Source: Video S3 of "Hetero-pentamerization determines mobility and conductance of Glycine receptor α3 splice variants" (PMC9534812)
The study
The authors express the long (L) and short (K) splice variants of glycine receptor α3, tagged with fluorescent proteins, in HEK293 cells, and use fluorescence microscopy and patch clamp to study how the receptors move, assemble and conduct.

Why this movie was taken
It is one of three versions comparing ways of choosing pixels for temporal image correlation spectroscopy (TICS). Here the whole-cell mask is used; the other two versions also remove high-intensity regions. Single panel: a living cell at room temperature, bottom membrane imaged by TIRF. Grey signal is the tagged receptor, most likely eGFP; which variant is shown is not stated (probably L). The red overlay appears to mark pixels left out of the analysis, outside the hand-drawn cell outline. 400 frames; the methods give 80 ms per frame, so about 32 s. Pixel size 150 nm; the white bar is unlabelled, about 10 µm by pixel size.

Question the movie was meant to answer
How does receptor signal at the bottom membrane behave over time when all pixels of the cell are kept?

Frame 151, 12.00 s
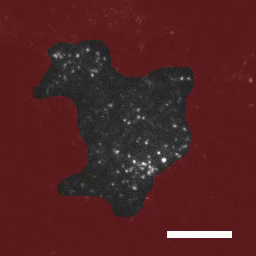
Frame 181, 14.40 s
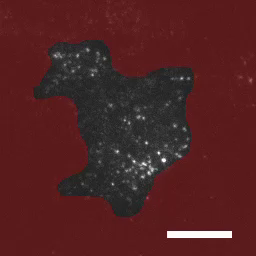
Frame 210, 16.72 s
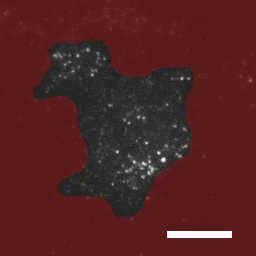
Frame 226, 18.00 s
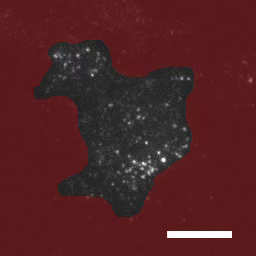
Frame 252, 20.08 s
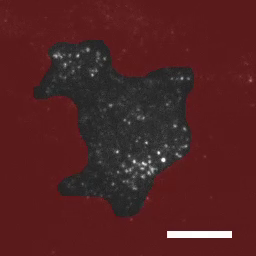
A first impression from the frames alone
A diffuse receptor patch builds up without any delivery flash. The patch, about 1.5 µm across, is weakest near 11 s, is recognisable by about 20-23 s and is strong from 26 s to the end, with weak points inside it. Nearby bright puncta fade meanwhile, so global brightening is unlikely. Known fusion events give a brief flash and spread; none is seen. Receptors may be collecting in the membrane, cortical ER or vesicles may be descending, or the membrane may be approaching the glass. It could be an early stage of new cluster formation, but that is a guess.

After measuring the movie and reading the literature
Receptor glow between spots fades, then returns
In one cell, a faint receptor glow between bright spots faded and came back over about 20 seconds; by eye it looks like shifting strands rather than an even patch, and what the strands are was not tested.

What caused this event is untested: there is no organelle marker, membrane dye or surface quench, and no second long recording. The evidence is one main site in one cell. Videos S4 and S5 are the same recording, and S1 and S2 have only ten frames.

What is measured is a local dip and return. A 1.5 µm disk between the receptor crowd and an outlying punctum goes from 66-68 display units to 59 at about 12 s and to 74 at the end, with frame scatter of 1.2. That is among the largest rises in the cell (99.8th percentile); one other site, (67,61), is as large. Drift is at most 0.15 pixel and the outside level shifts by half a unit. The authors' additive frame-mean correction explains the flat cell mean and cannot give a local gain of this size. The first reader was therefore right about the rise from 11 s to the end, but missed that the glow was there at the start; the net gain is about 12%.

The patch is not simply diffuse. By eye, short averages show strands joining stationary puncta, and one chosen gap changes by 8 units between half-second bins. Late in the movie two compact spots supply roughly 42% of the gain, though one of them mainly regains its starting level. Several measurements speak against distinct strands: off-strand pixels rise as well, the strand centre hardly moves, one bridge never exceeds its early level, and slow fluctuation is only slightly above that of same-brightness pixels elsewhere (5.7 against 4.4 times noise). No ridge test or compression control was run.

My best guess, at 45%, is receptor-bearing internal membrane rearranging in the illuminated layer, as known for ER tubules carrying puncta at the ventral surface and for transient ER contacts in HEK293 cells. Membrane approach to the glass, receptor collection and vesicle movement remain open. One neighbouring punctum lost 26% against 17% for bright pixels generally, so local redistribution is not excluded. Absence of a delivery flash is not established, since jumps occur at puncta in the patch and no known fusion served as a control.

The passages and figures of the paper that I opened (Figs 1-3) do not describe this; Fig. S4C-D could be read only by legend. An ER marker with a membrane dye in several cells would decide.

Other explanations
1. Membrane approaching the glass: about 20%. For: reversible; off-strand pixels rise and (148,186) goes 41 to 48. Against: punctum (134,188) does not brighten with it. Needs a membrane dye.
2. Receptors collecting in the plasma membrane: about 15%. For: two compact spots brighten at the end; punctum (134,188) falls 26%, more than the 17% of >120-level pixels, so some local loss beyond average bleaching is possible. Against: one spot mostly recovers its starting level.
3. Vesicles arriving or moving: about 15%. For: paired late spots. Against: no dominant jump, but the test is weak.
4. Drift, normalisation or compression: about 5%. Against: drift <=0.15 px, additive correction about 0.5 unit in this interval. Compression can shape faint strands and was not tested.

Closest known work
Nearest opened: PMC3372476, puncta at tips of dynamic ER tubules at the ventral surface by TIRF; same look, but an ER-resident phosphatase with ER evidence, which is lacking here. PMC6380216 (opened), review: transient ER-PM junctions in HEK293 cells, Kv2.1 clusters on cortical ER; same cell type, but a tether not known for GlyR alpha3. PMC5589798 (opened): alpha3 GlyR clustering and diffusion; same receptor, no such growth in the passages read. PMC5292596 and PMC4214196: listings only. PMC9534812: source. What is left as new: one 20 s dip and return of GlyR alpha3 signal between puncta in one cell, mechanism unknown.

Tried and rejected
Global brightening, drift and the additive frame correction are rejected as the cause of +15 units. My earlier claim of shape change was tied to a 75-to-58 contrast 4 s apart; the half-second evidence is the 8-unit steps given above. My earlier statement that neighbour fading fits bleaching was too strong for punctum (134,188), which fell 26% against 17%. The excess-fluctuation test, strand centroid and off-strand traces did not support discrete strands. Flash search: no positive control. Not run: ridge test against a noise model, compression control. Seven literature searches found no report of this event.

